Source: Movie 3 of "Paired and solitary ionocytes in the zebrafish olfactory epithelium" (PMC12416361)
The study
The authors characterise ionocytes (mitochondria-rich, ion-transporting cells) in the zebrafish olfactory epithelium using transcriptomics, in situ hybridisation, live imaging and electron microscopy. Part of the work asks where these cells come from during development.

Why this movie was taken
To test skin cells as a possible source of ionocytes. A live, anaesthetised larva carries Tg(krtt1c19e:lyn-tdTomato), which labels skin cells, and Tg(-8.0cldnb:lyn-EGFP). Both are lyn-tagged fluorescent proteins. Spinning-disk confocal, 40x, 28.5 °C. Top panel: two-colour merge, presumably tdTomato magenta and EGFP blue. Bottom panel: one channel in inverted grey, apparently tdTomato (dark = signal). The caption mentions an arrow in a middle panel; no such panel is evident in the first and last frames. The printed clock runs from 76 to 89 hpf (hours post-fertilisation) over 116 frames; the frame interval is not stated. The caption gives the scale bar as 5 µm, which looks small for these cells. The caption refers to olfactory epithelium and neuromasts, but structures are not labelled in the frames seen.

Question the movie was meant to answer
Where are tdTomato-labelled cells found over time, and do any of them move into the olfactory epithelium or neuromasts?

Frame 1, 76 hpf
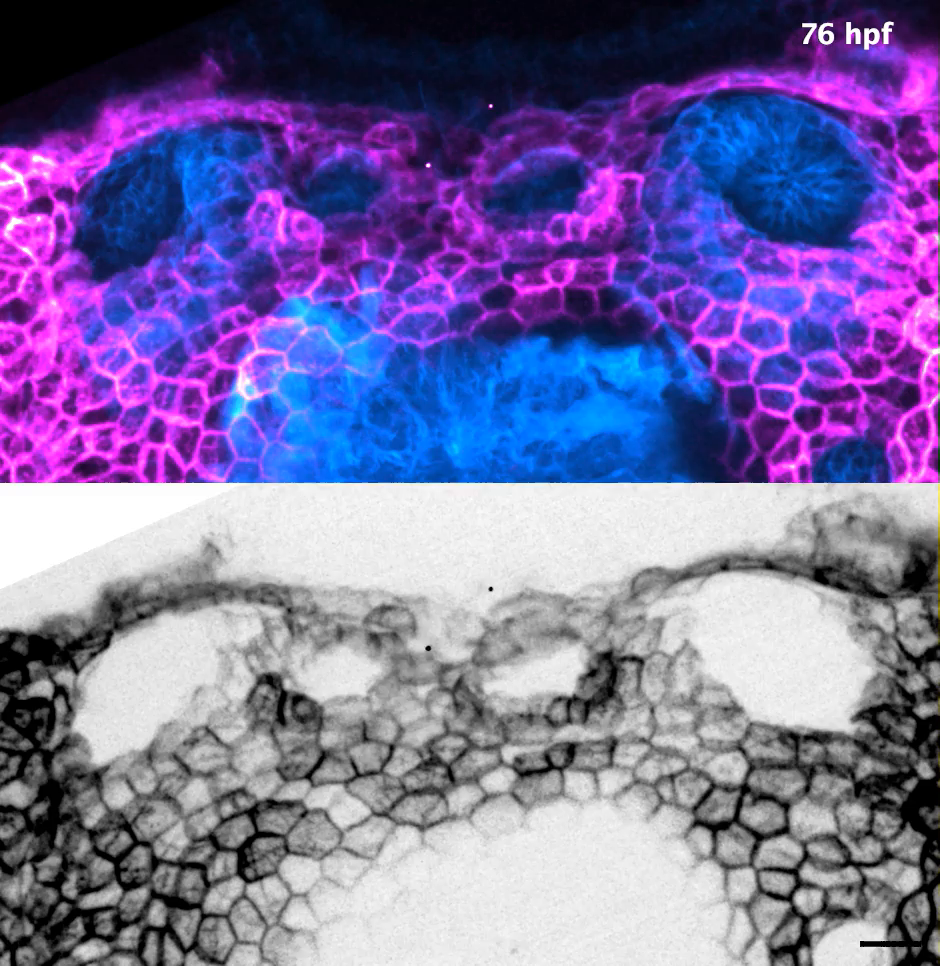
The two large EGFP-rich ovals are probably the olfactory pits at the front of the larval head, each a sensory epithelium set into the skin. The smaller pair between them, and a round patch farther back, are probably neuromasts, the lateral line's water-motion sensors. Around them, the krtt1c19e promoter, known to mark basal keratinocytes, drives membrane-anchored tdTomato that outlines a tightly packed polygonal sheet. Ionocytes are thought to regulate the ions bathing sensory surfaces. In neuromasts, other work shows that skin-derived precursors migrate in and become ionocytes; this movie asks whether skin also supplies the nose. An invading cell should carry its tdTomato membrane in with it, unless the label fades, though tdTomato alone would not prove ionocyte fate.

At 76 hpf the boundary looks sharp: keratinocytes border both pits, but no clear tdTomato-outlined cell lies inside either. One pit already looks organised, its EGFP-labelled membranes converging toward the centre as elongated epithelial cells would. Strongly labelled cells cluster beside the smaller organs; they could be precursors, or simply crowded or brightly expressing keratinocytes. The broad central tdTomato gap is probably the curved skin leaving the imaged depth, exposing EGFP-bright tissue, perhaps brain, rather than missing skin.

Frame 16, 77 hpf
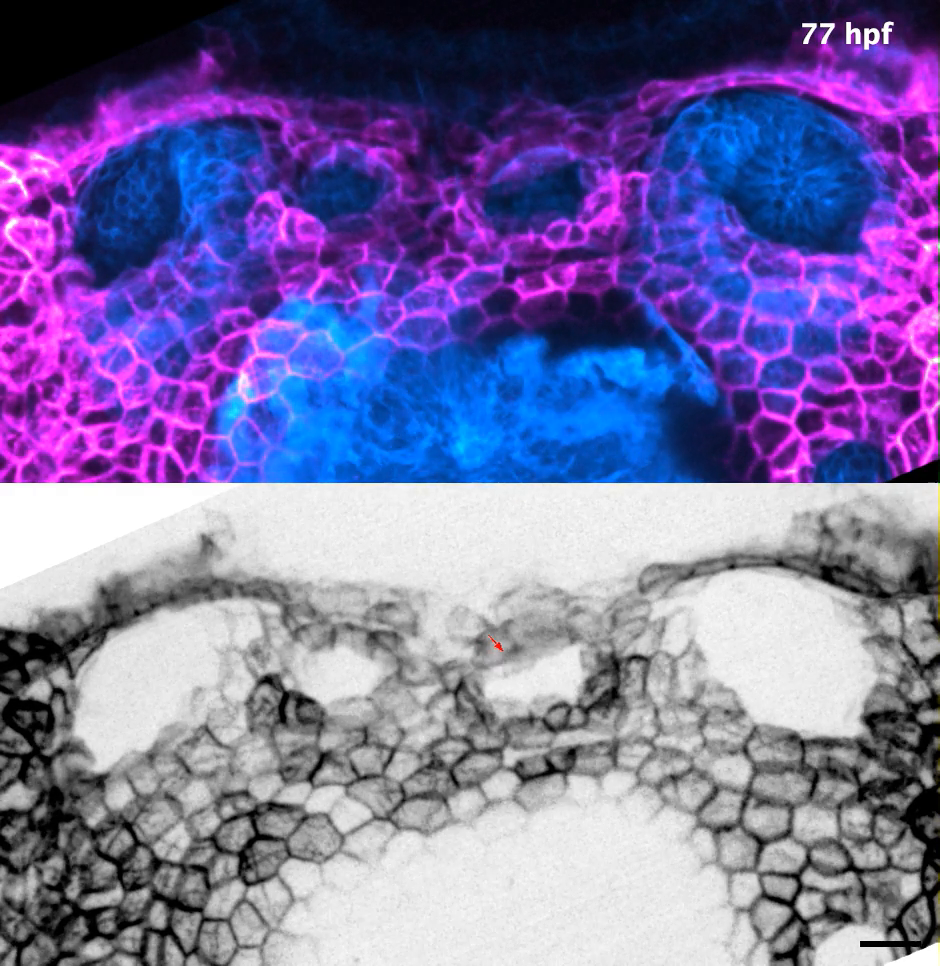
A skin-derived cell is already testing the border of the larger presumed neuromast, while the keratinocyte sheet around it holds still. From late in the 76 hpf hour a small, rounded tdTomato-labelled lobe bulges from the anterior rim into the organ, where the authors place their arrow, and it shows as a nearly complete little ring at 77 hpf before fading back to a faint fringe along the rim. It is probably the leading part of a cell pushing between neuromast cells; its loss from view could be withdrawal or a slip out of the imaged depth. The smaller neuromast and both olfactory pits stay clear of labelled cells.

Skin cells farther back largely keep their neighbours, so the sheet behaves as a stable epithelium, not a streaming one, and any contribution to the organs should come from individual cells crossing the border.

The crowded, tdTomato-rich cells along the side of the larger neuromast shift and change outline. Two small rounded cells sit side by side on its posterior rim, present from the start. In other work a single skin precursor divides and the resulting pair invades (PMC11528218), so paired cells here are of interest, but I see no division or entry by these two.

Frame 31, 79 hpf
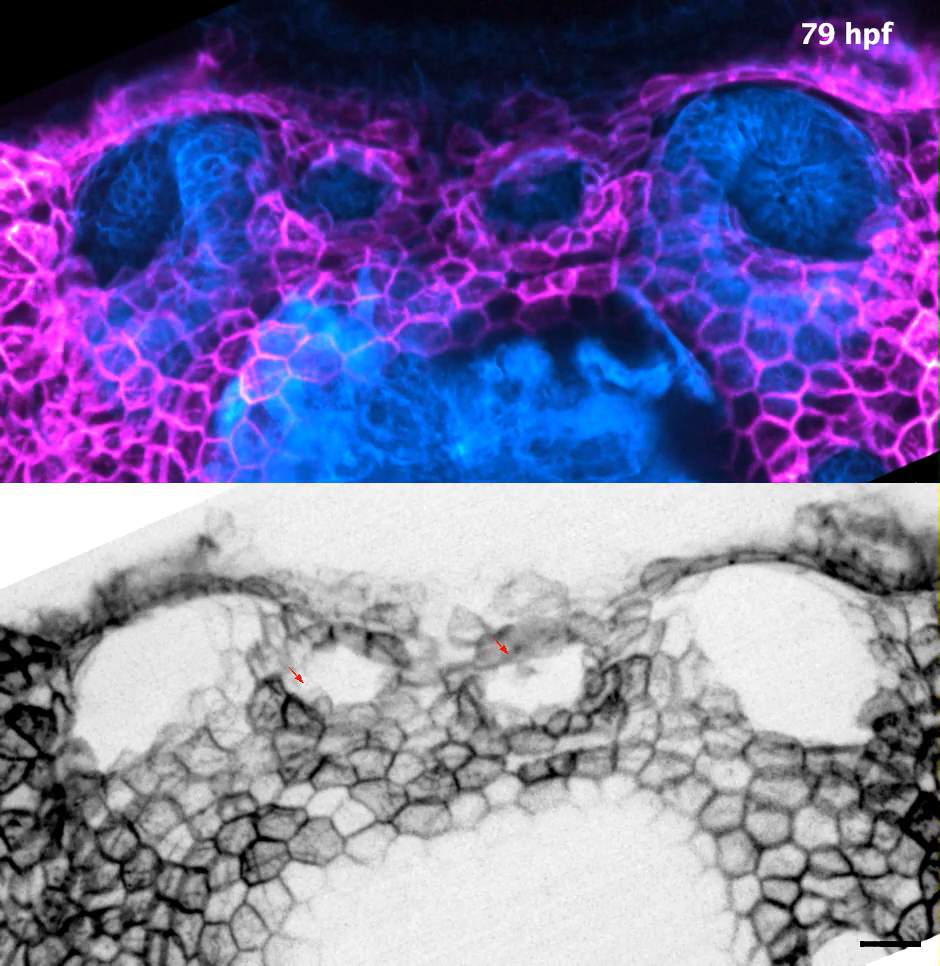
Skin-derived cells are now crossing the border of both presumed neuromasts, while the olfactory pits stay closed to them. In the larger one, the site probed at 77 hpf stays nearly quiet until about 78 hpf, and then labelled material reappears beneath the arrowed anterior rim and extends inward as a faint tongue. Returning at the same place, it is probably the same cell trying again. In the smaller neuromast, a rounded tdTomato outline bulges abruptly at about 79 hpf from beside the strongly labelled cluster, and a second arrow marks it. It takes only a few frames to appear, which suits a cell squeezing through a newly opened contact or rising into the imaged depth.

Both intrusions are local while the surrounding keratinocytes largely keep their places, which fits individual cells wedging between neuromast cells, probably by loosening and remaking their contacts. A keratinocyte edge sliding over or under the organ could look similar.

The rounded pair on the posterior rim of the larger neuromast is still in place and still outside. Neither olfactory pit shows a clear tdTomato-outlined cell inside, although the keratinocytes beside them are just as close.

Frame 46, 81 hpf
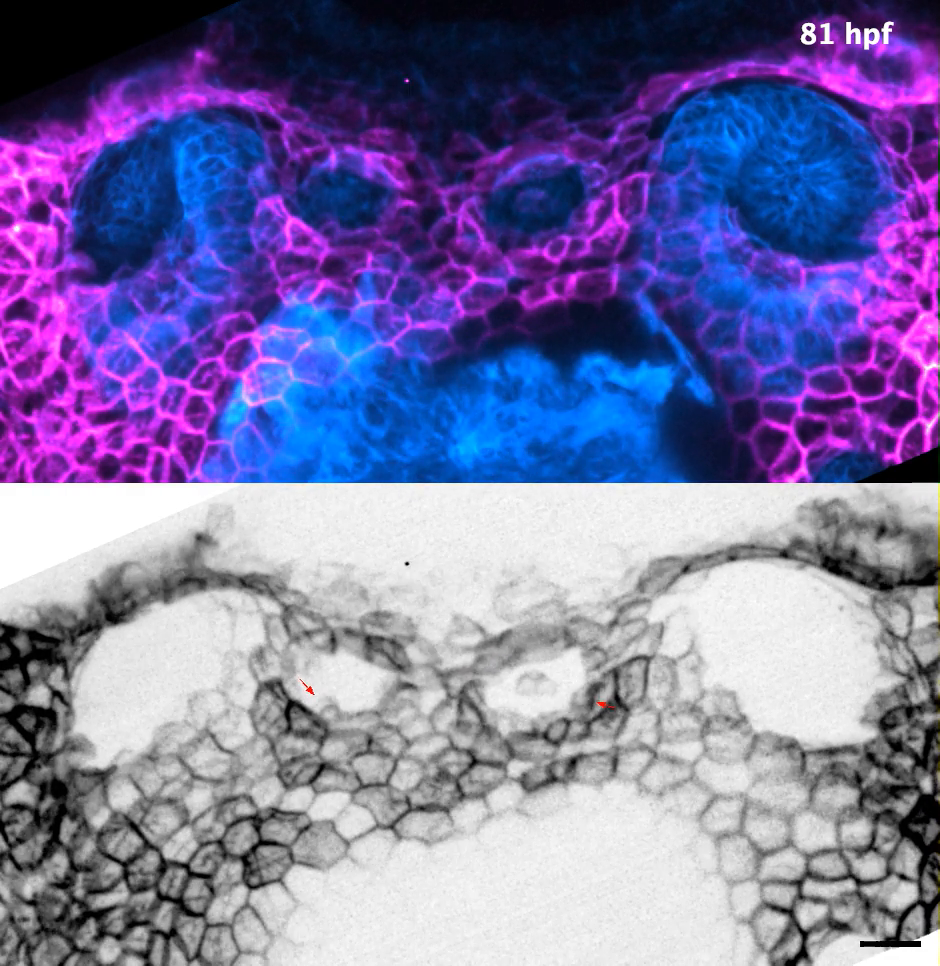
In the larger presumed neuromast, skin-derived material has gone from the rim to the interior. The faint tongue of 79 hpf loses its contact with the anterior rim at about 80 hpf and becomes a compact, closed tdTomato outline near the organ's middle, with unlabelled space around it. A separate body like this is hard to explain as the edge of an overlapping keratinocyte, so invasion is now the better reading. By 81 hpf the outline looks two-lobed with a partition, which suggests a pair of cells, as in known neuromast ionocyte entry (PMC11528218), though one folded cell remains possible. It probably moved by exchanging contacts with the neuromast cells while the organ kept its shape. Its ionocyte fate is untested here.

The authors' arrow now marks the tdTomato-rich cells on the side rim of this organ, probably a second entry site; nothing has clearly detached there. In the smaller neuromast, the arrowed cell advances only slightly along the border and still touches the margin.

Neither olfactory pit contains a clear skin-derived cell; the labelled lobes along their rims were already there earlier and have not moved in. Skin over the posterior edge of one pit keeps losing tdTomato much faster than skin elsewhere, so it is probably leaving the imaged depth as the EGFP-labelled epithelium beneath comes into view.

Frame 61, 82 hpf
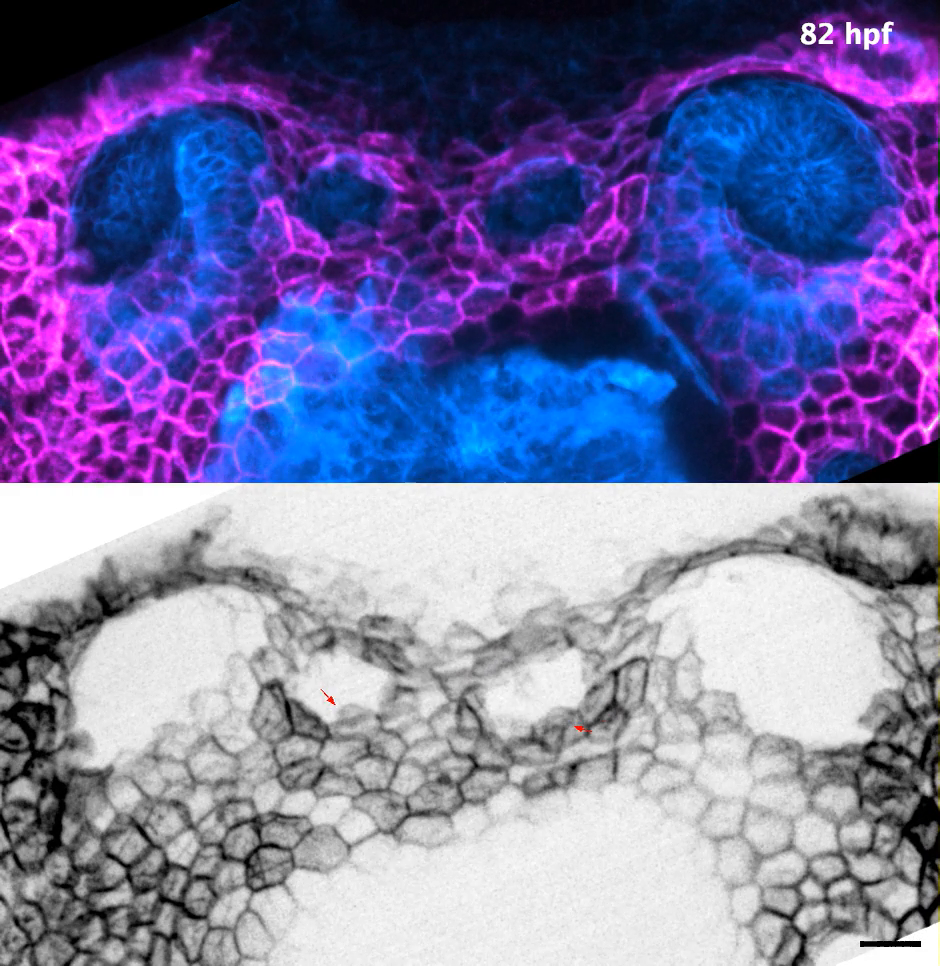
Skin-derived cells now move along the borders of both presumed neuromasts as well as straight inward. In the smaller one, the arrowed tdTomato-labelled cell slides along the posterior rim toward its middle, forming a low dome that still touches the margin. In the larger one, the second arrowed cell leaves the tdTomato-rich group at the side and travels along the rim to its posterior edge, where it bulges slightly inward. Such cells could be exchanging contacts along the edge before inserting. In a companion recording of labelled nuclei from the same study, a pair likewise reaches a neuromast at its edge and keeps shifting around the periphery. An overlapping keratinocyte remains possible.

The two-lobed outline inside the larger neuromast tightens into a single rounded outline at about 81 hpf, shrinks to a dense crescent at 82 hpf, and is barely visible at the end of that hour. The loss is gradual and the neuromast keeps its EGFP-labelled form. The body probably sank or rose out of the imaged depth, but shedding, death or loss of the label are possible, so its settling is not established.

Both olfactory pits still lack a clear skin-derived cell inside; the labelled lobes at their rims have not advanced.

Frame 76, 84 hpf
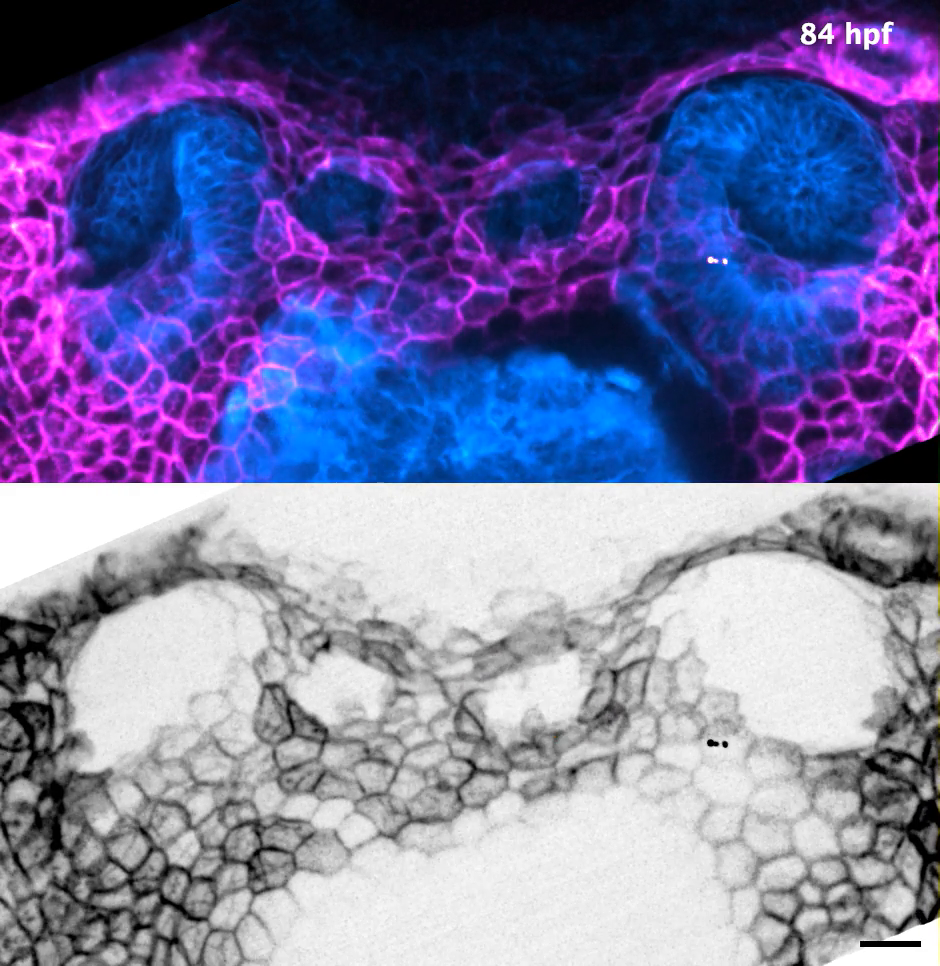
Skin-derived cells now push from the posterior rims into both presumed neuromasts, the inward step that should follow the travel along the border seen earlier. In the smaller one, the low dome of 82 hpf narrows and rises, and by about 84 hpf it is a compact tdTomato outline with a partition, set just inside a separate rim cell. The partition suggests a pair, though a fold would look alike; the outline then becomes faint and evenly filled. In the larger one, the arrowed cell reaches the middle of the posterior margin, having taken roughly three and a half hours from its starting group at the side, and raises a small upright lobe into the organ. Both are probably cells wedging between neuromast cells while staying next to the margin, which makes a passively overlapping keratinocyte less likely.

The earlier two-lobed body has not clearly returned, but faint tdTomato lingers between its former place and the anterior rim. This could be the last of that cell drifting back toward the edge or out of the imaged depth.

The tdTomato-rich cells beside the larger neuromast also change outline, by local rearrangement or a shift in depth, while most of the sheet holds.

Neither olfactory pit gains a clear skin-derived cell. The brilliant dots near one pit arise abruptly and appear in both panels, so they are probably autofluorescent particles rather than invaders.

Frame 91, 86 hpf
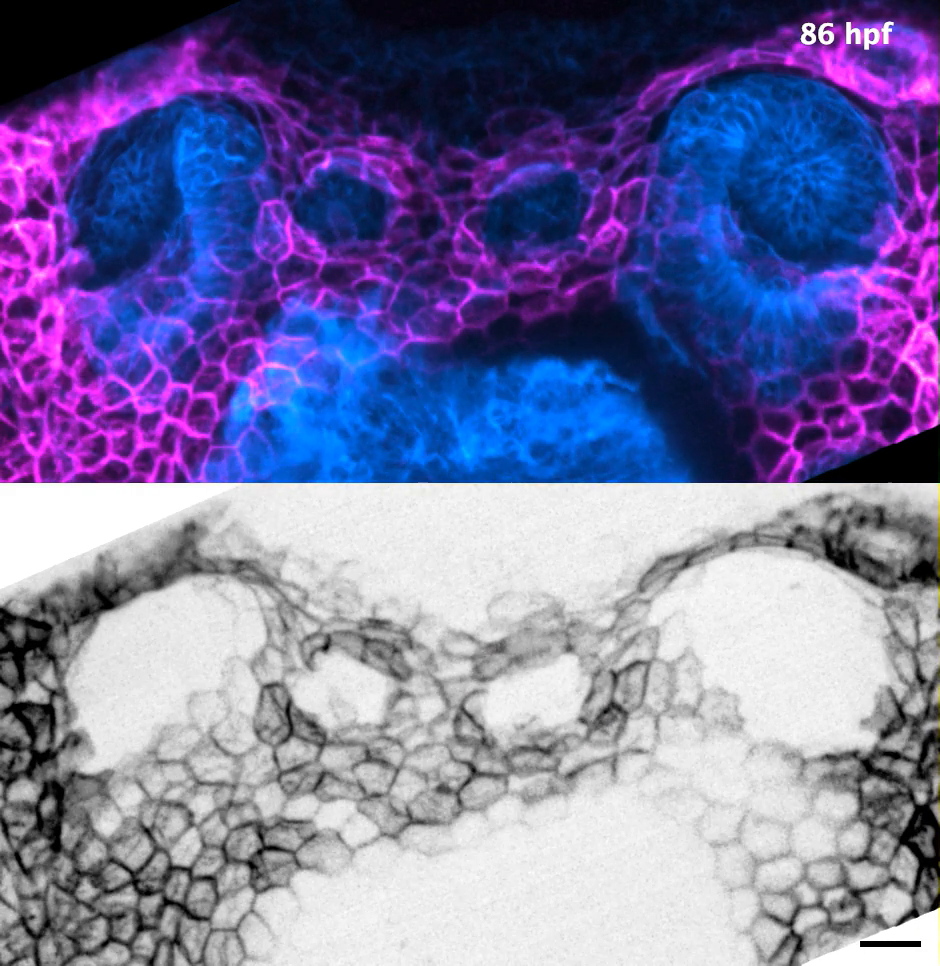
Skin-derived cells stay inside the posterior edge of both presumed neuromasts, and in the smaller one the entry becomes more convincing. Around 85 hpf its outline opens into a closed, partitioned ring standing in the organ interior, with EGFP-labelled neuromast tissue around most of it. It then grows faint and elongated toward 86 hpf but does not go back to the rim. A partition seen repeatedly fits a pair of cells, as known for neuromast ionocytes, although folded membrane could mimic it. In the larger neuromast the upright lobe shortens into a small rounded loop close to the posterior rim and remains there, with its clarity varying from frame to frame. Both are probably cells settling between neuromast cells while moving slightly in and out of the imaged depth.

Depth does matter in this larva: the skin over the posterior edge of one olfactory pit has been losing tdTomato since the start, while the palisade of elongated EGFP-labelled cells there becomes clearer. Nearby EGFP keeps its brightness, so the skin is probably leaving the imaged volume as the head turns or grows.

A tdTomato-rich cell at the anterior corner of the smaller neuromast sharpens into a hooked outline, still at the margin. The olfactory pits remain free of clear skin-derived cells; a tiny tdTomato speck passes through one, far too small to be a whole cell and perhaps a fragment or particle.

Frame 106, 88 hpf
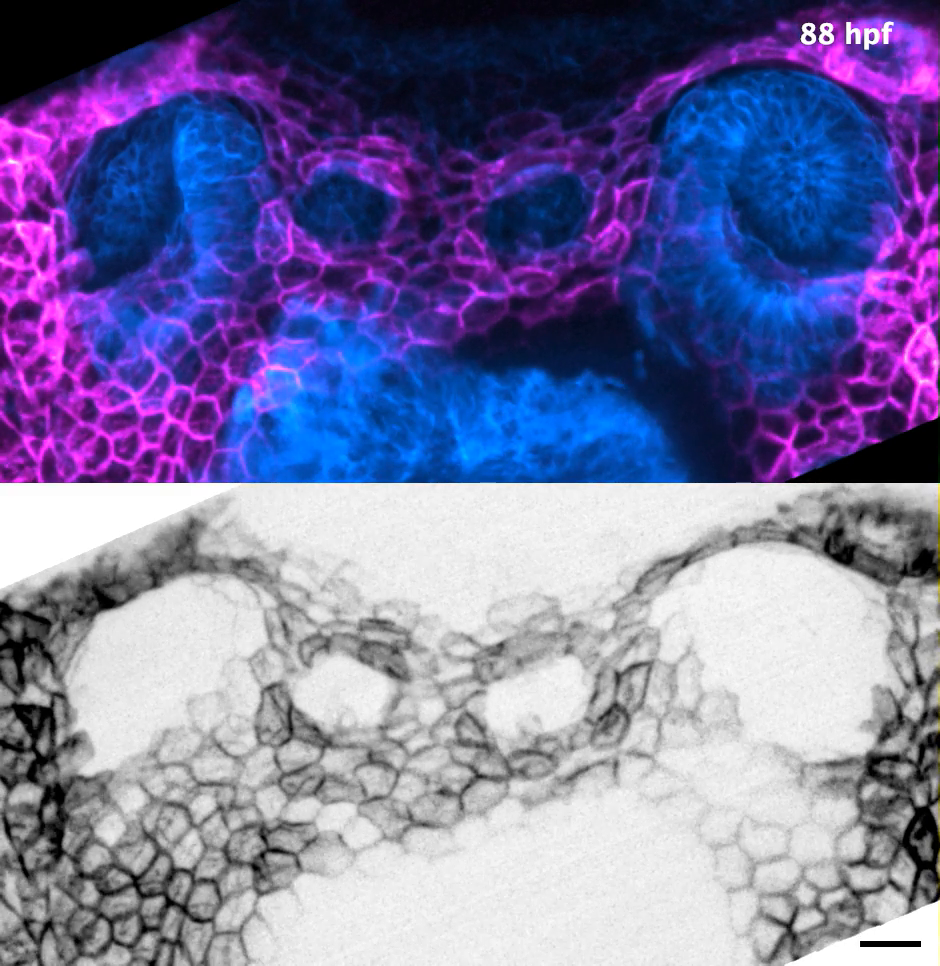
Skin-derived cells keep their places just inside the posterior edges of both presumed neuromasts, the behaviour expected of cells that have inserted rather than brushed past. In the larger one, the loop at the rim becomes a closed, rounded tdTomato outline projecting into the organ, clear at about 87 hpf and broader, with lobes, toward 88 hpf. In the smaller one, the outline is low and rounded at 87 hpf, then dim, and by 88 hpf one or two small rings lie side by side at the same place. All these profiles are much smaller than neighbouring keratinocytes, so they are probably narrow parts of cells held between neuromast cells, or slices through cells lying mostly at another depth.

The paired rings and lobes fit the pairs in which neuromast ionocytes arise, but no division is visible and neither profile can be linked to the body lost from the larger neuromast. The hooked cell of the smaller neuromast becomes less sharp without entering, so it was probably an ordinary border cell.

Both olfactory pits remain free of clear skin-derived cells; specks in them come and go, far too small to be cells.

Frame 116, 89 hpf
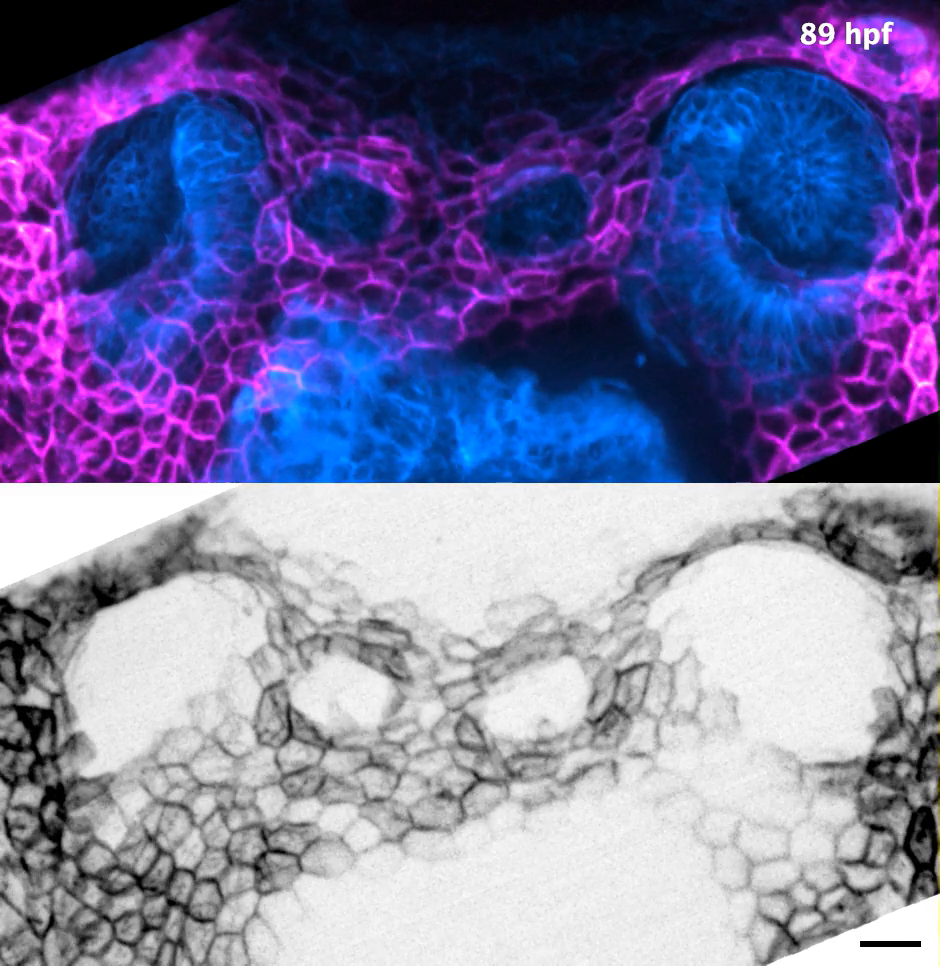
The skin-derived cells end the movie still within the posterior edges of both presumed neuromasts, but their tdTomato is fading. In the smaller one, small rings, two side by side for a moment early in the hour and one later, give way to a faint, evenly filled wedge at the margin. In the larger one, the rounded outline dims to a compact spot low on the rim. Skin elsewhere barely loses brightness in this interval, so bleaching alone does not explain the fading; the cells may be leaving the imaged depth, or diluting a skin label they no longer make as they change fate. Neither is tested here.

Over the 13 hours, labelled cells crossed the border at three places: the anterior rim of the larger neuromast, giving a closed body inside it by 81 hpf that was later lost, and a route along the posterior rim in each organ, where labelled profiles then stayed inside for about five hours. Brief dimming between frames did not amount to retreat. Both olfactory pits kept bordering keratinocytes but never showed a clear tdTomato-labelled cell inside. Their ionocytes may therefore come from another source, but entry at other times or depths, or after label loss, is not excluded.

